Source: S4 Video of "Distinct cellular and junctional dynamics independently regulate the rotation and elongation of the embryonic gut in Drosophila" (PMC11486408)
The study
The embryonic hindgut is a single-layered epithelial tube that changes shape during development, both rotating and elongating. The authors combine live imaging, mutants, organ culture with an inhibitor, and computer models to ask how cell behaviours in the epithelium relate to these shape changes.

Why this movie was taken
It is the wild-type reference for nuclear tracking, to be compared with genetically altered embryos. Nuclei of the hindgut epithelium carry the nuclear marker RedStinger (shown in grey), expressed with Gal4-UAS. Green, yellow and blue circles are added marks: each colour follows one of three central columns of nuclei lined up along the anterior-posterior axis at 0 min. Live embryo from late stage 12, confocal, seen from the dorsal side, anterior on top. The root part of the hindgut was analysed, and the z depth was adjusted at each time point to follow the nuclei. Single panel; frames 5 min apart, printed clock 0 to 60 min. No scale bar in the frames.

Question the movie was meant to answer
Do the positions of nuclei in the hindgut epithelium change relative to one another over one hour, and if so, how?

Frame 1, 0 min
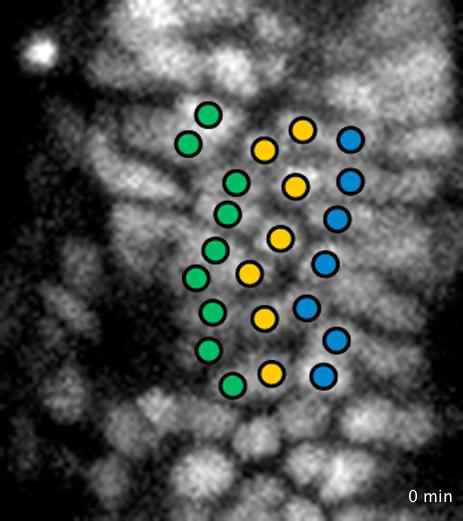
The embryonic hindgut is a tube of one epithelial layer, its cells joined by adherens junctions, with apical faces toward the lumen and basal faces toward the surrounding visceral muscle. In earlier work, wild-type hindguts at about this stage begin as a hooked, bilaterally symmetric tube, then rotate left-handedly by about 90° while lengthening. Dorsal cells near the root slid leftward relative to the cells just posterior to them, with over 90% of junctions not remodelled, whereas intercalation was linked to elongation (PMC5997448).

RedStinger marks each nucleus, so nuclear position stands in for cell position, though nuclei can also shift within their cells. A rigid roll about the tube's long axis would carry nuclei sideways together, and a rigid in-plane turn would tilt rows and columns equally. Sliding would tilt columns without an equal tilt of rows, and intercalation would open gaps or mix columns.

At the start, 23 nuclei in the root form three roughly anterior-posterior columns: nine left, seven middle, seven right. The columns are uneven but distinct, as expected of an irregularly packed epithelium. Tracked nuclei sit in rounded profiles, while many flanking ones are elongated across the tube, probably because the central wall is seen face-on and the side walls are cut along the apical-basal axis. One frame cannot show motion, so this arrangement is the baseline.

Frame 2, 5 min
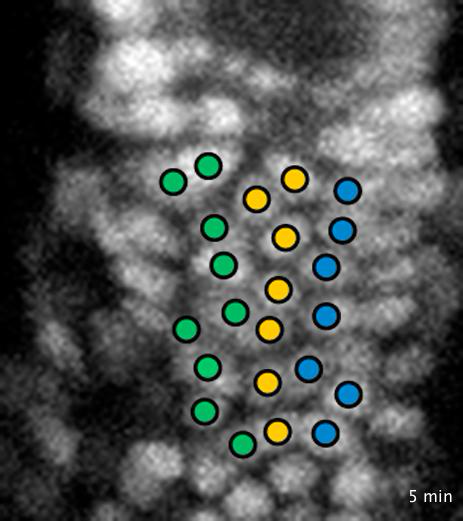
The hindgut epithelium already behaves as a deformable sheet, with neighbouring nuclei making small moves relative to one another while keeping their column order. Most of the displacement is a shared posterior shift that also carries untracked nuclei, so it reflects whole-gut movement or embryo drift and says nothing about sliding.

Beneath it, anterior nuclei edge left while several posterior ones edge right. This reduces the initial lean of the middle and right columns and slightly increases that of the left, which began almost straight with its anterior end marginally to the left. Left and right columns move posteriorly by similar amounts, so this fits shear better than a simple in-plane turn, though one interval, with refocusing, is weak evidence. The array also lengthens by only about 3%.

Local moves are clearer: the two anterior nuclei of the left column swing from an oblique to a more transverse pairing, and the fifth nuclei of the left and middle columns move right together, away from the left column's sixth. Cells are probably adjusting their contacts, but nuclei shifting inside cells could do the same. No columns have mixed.

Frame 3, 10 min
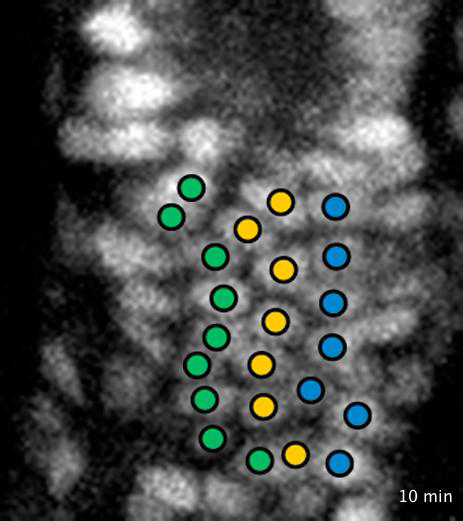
The hindgut root is shearing more clearly now: anterior nuclei in all three columns move left, while the posterior-most ones move right. The left column, almost straight at the start, now leans by about 9° with its anterior end to the left; the middle column has swung past upright to about 3° the same way, and the right one has become nearly straight. All three columns again drift posteriorly by similar amounts, whereas a rigid in-plane turn would have carried the left column clearly farther than the right. A progressive sideways offset between successive cells along the tube, as in sliding or twisting of the wall, is therefore the better reading, although refocusing on a curved wall could contribute.

Column order holds, and only the right column lengthens noticeably, so there is no consistent elongation or intercalation yet.

The local moves noted at 5 min look like fluctuations: the anterior left pair swings back to an oblique arrangement, and the left column's fifth nucleus returns toward its sixth. Nuclei shifting within cells, or small reversible changes in packing, could explain them.

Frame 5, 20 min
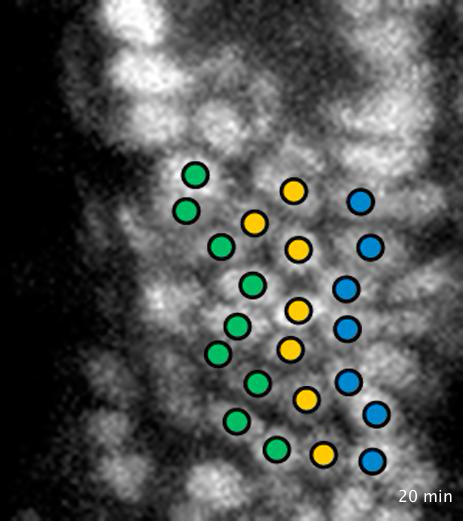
The hindgut root keeps shearing, with most of the new shear in the first five minutes. Anterior nuclei of the left and middle columns again lag to the left while posterior ones move right, so these columns lean more. A shared shift rightward and slightly anterior, which untracked nuclei also follow, then dominates. In the right column the early shear is partly undone, so the deformation is neither uniform nor steady. Left nuclei move anteriorly slightly more than right ones, opposite to what a rigid turn with this tilt would give, which again favours sliding or twisting of the wall.

The seventh nucleus of the left column steps rightward in the first five minutes, out of line with the sixth and eighth and toward the middle column, and then mostly holds that offset while the whole patch shifts, leaving a zigzag. Its cell may be starting to exchange neighbours, but without membranes, nuclear movement within the cell remains possible. The anterior left pair swings transversely and back again, supporting fluctuation there. The columns stay unmixed, with little lengthening and no narrowing of the tracked patch.

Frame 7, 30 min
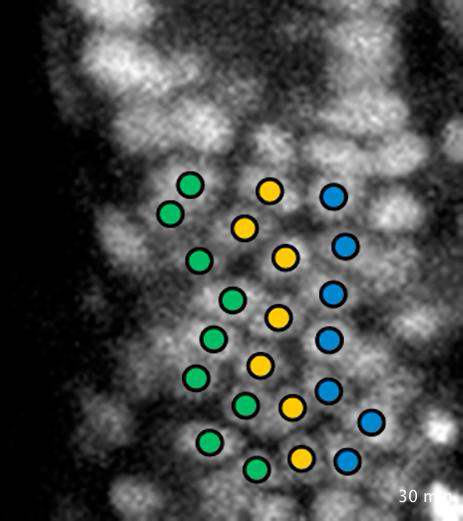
The hindgut root now deforms mainly by its columns slipping along the anterior-posterior axis, while the earlier sideways shear pauses. In the first five minutes, left nuclei move posteriorly, middle ones less, and right ones hardly at all. Rows across the tube therefore change tilt by about 5°, yet the columns lean no more overall, and the left one leans slightly less. A rigid in-plane turn would tilt rows and columns together, so neighbours are probably sliding past one another. The slip reverses the previous interval's weaker left-right difference, so refocusing on the curved wall may contribute. In the second five minutes a shared leftward shift, also seen in untracked nuclei, dominates.

The left column's seventh nucleus steps farther out of line, and the middle column's fifth moves left, bringing the two almost onto one line. These cells may be starting to interdigitate, though no order is exchanged. The columns lengthen by about 2–4%, without narrowing of the patch.

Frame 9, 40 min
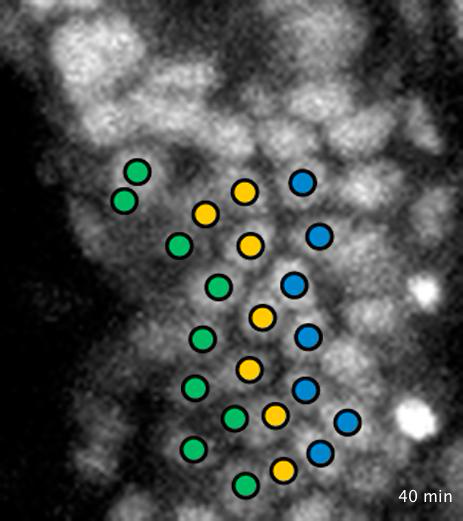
The hindgut root resumes its sideways shear and then begins to lengthen more strongly. In the first five minutes anterior nuclei move left far more than posterior ones, most strongly the left column's leading pair, so columns lean further. In the next five, anterior rows move anteriorly while posterior nuclei mostly do not, widening gaps within columns. Over the interval the left column lengthens by about 10%, the middle by 4% and the right by 2–3%, as the posterior two-thirds of the patch narrows. This hints at convergent extension, although the front widens and refocusing could contribute.

Anteriorly, columns lean with little matching tilt of rows; posteriorly, rows tilt as left and middle nuclei slip posteriorly past right ones, without extra lean. A rigid turn would couple these, so cells are probably sliding.

The left column's seventh nucleus falls back toward its line and then steps out again, so its displacement looks reversible. Columns remain unmixed.

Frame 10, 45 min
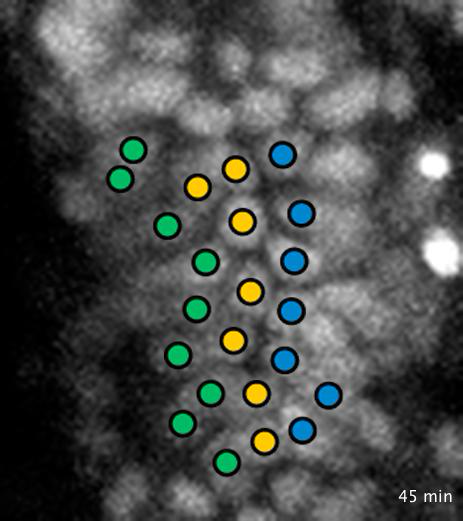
The hindgut root pauses its lengthening and partly reverses its sideways shear. Most movement is a shared anterior and leftward shift, which untracked nuclei follow, so it reflects whole-gut movement or drift. Beneath it, posterior nuclei of the left and middle columns move left more than anterior ones, reducing their lean, while the three columns advance equally. A rigid turn would have separated left from right columns along the axis, so this looks like partial recoil of the sheared wall, though refocusing could contribute.

The left column keeps its earlier length, the middle shortens and the right lengthens by about 2% each. The front narrows as right-hand nuclei move inward, undoing some of its earlier widening.

The right column's third nucleus lags as its neighbours move left, nearly erasing their zigzag and widening its gap from the middle column. The left column's seventh nucleus again falls partly back. Both shifts suggest reversible packing changes or nuclear movement within cells, without completed intercalation. Columns remain unmixed.

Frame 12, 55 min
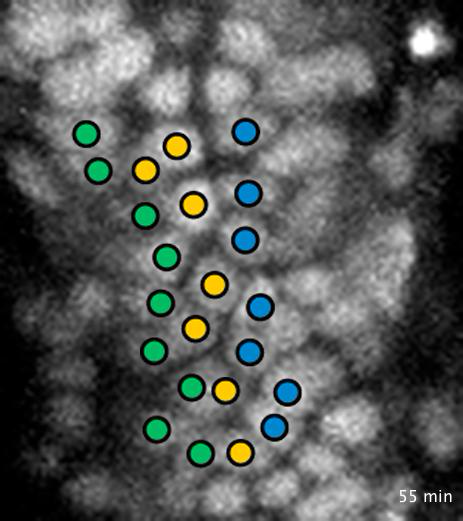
The hindgut root resumes lengthening while it narrows, so the pause at 45 min was brief. The middle column extends along the axis by about 12%, the right by 7% and the left by 2%, mostly in the first five minutes, as the outer columns come about 9% closer on average. This strengthens the case for convergent extension, although the front pair stays wide and refocusing may contribute.

In that first phase, left nuclei slip posteriorly past right ones without a consistent lean. Then anterior nuclei move left about twice as far as posterior ones, restoring the lean without further matching row tilt. This separation in time favours sliding over rigid turning; the shared anterior-left shift is whole-gut movement or drift.

Gaps open between the third and fourth nuclei of the middle and right columns, probably through cell stretching or rearrangement. The left column's seventh nucleus and the middle's sixth now lie nearly touching, perhaps beginning to interdigitate, but columns remain unmixed. The leading middle pair swings toward the axis and partly back, again suggesting reversible packing changes or nuclear movement within cells.

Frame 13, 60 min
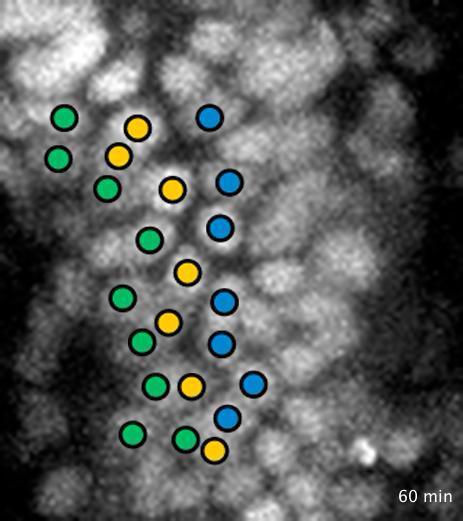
The hindgut root narrows further while its lengthening and shear become uneven. The middle column lengthens by about 5%, the left and right by only about 1%, and the outer columns come about 5% closer, mainly posteriorly. This supports modest convergent extension. A shared leftward and anterior shift, which untracked nuclei follow, is whole-gut movement or drift. Relative to it, the left column leans slightly more, the middle hardly changes and the right leans less, which a rigid turn would not produce.

Gaps on both sides of the left column's fourth nucleus widen by about 40%, as its fifth moves left and its sixth moves inward, probably through local stretching or rearrangement. The left column's seventh and middle's sixth nuclei travel together without exchanging order, while the last nuclei of all three columns crowd together, perhaps through tighter packing or refocusing.

Over the hour, anterior nuclei end left of posterior ones, clearly in the left and middle columns and weakly in the right. This reverses the initial lean of the middle and right columns and steepens the left, without mixing columns. Neighbouring cells therefore probably slid cumulatively, in fluctuating steps, as expected if sliding contributes to rotation. Nuclei alone cannot confirm contact changes or the force driving them.

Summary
The hindgut root is a single-layered tube whose cells change relative position, as reported by their RedStinger-marked nuclei. At 0 min the left column ran nearly straight, and the middle and right columns leaned with anterior nuclei to the right. Anterior nuclei then moved left relative to posterior ones, and most of this swing (12–15° per column) was complete by 15 min. The lean eased at 20–30 min, peaked again in all three columns at 35 min, partly reversed by 45 min, and rose again by 55–60 min in the left and middle columns. The right column ended only weakly leaning.

Lengthening came later: about 5–11% by 30 min, then faster. Over the hour the columns extended along the axis by about 19% (left), 32% (middle) and 27% (right). The outer columns first spread slightly, then ended about 14% closer on average, mostly after 45 min. The columns never mixed. In earlier work, wild-type dorsal cells slide leftward past their posterior neighbours, mostly without junction remodelling, as the hindgut rotates left-handedly (PMC5997448). These movements fit that, but no contacts or forces were seen.

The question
Yes, nuclei change relative position. The 0, 10, 30 and 60 min frames show it clearly: columns swing by roughly 12–20°, anterior end leftward, spacing changes unevenly, and the columns do not mix. The movie answers how only partly. Over the hour the rows tilt in the same sense, by about 10°, so the net result alone could include a large in-plane turn. Timing argues against one rigid turn: columns swung early while rows barely tilted, and rows tilted mainly at 20–25 and 45–50 min, when columns swung little. Leaning of the tube's shaft may still contribute, since its edge leans by about 20° in the companion wild-type membrane movie. In the E-cad mutant tracking movie, column lean fluctuates with little net swing, whereas Myo1D overexpression gives a swing like this one. Cumulative sliding with modest convergent extension is therefore probable, although these are single embryos, and refocusing on a curved wall and nuclear movement within cells remain possible.

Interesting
1. Shear and lengthening may be separable. Here most of the swing precedes most of the lengthening, and the E-cad mutant columns lengthen by about 18–28% with little net swing. I am moderately sure of the pattern, less of its generality. Tracking several embryos per genotype, with lean and length measured together, would test it.

2. Gaps within columns widen unevenly: several grow by over 50% (left nuclei 3–4 and 4–5, middle 3–4, right 1–2 and 3–4), at different times, while others hardly change. Cell stretching or insertion of untracked cells could cause this. The widening is clear, its cause uncertain. Membrane labelling with full z-stacks would distinguish them.

3. The posterior end converges while the front stays wide: the last left and right nuclei end less than half as far apart across the tube, mainly in the final five minutes. Rearrangement may be regional, or the wall may curve out of the plane. So late a change in a few nuclei is weak evidence. Three-dimensional tracking on an unrolled tube surface would test it.

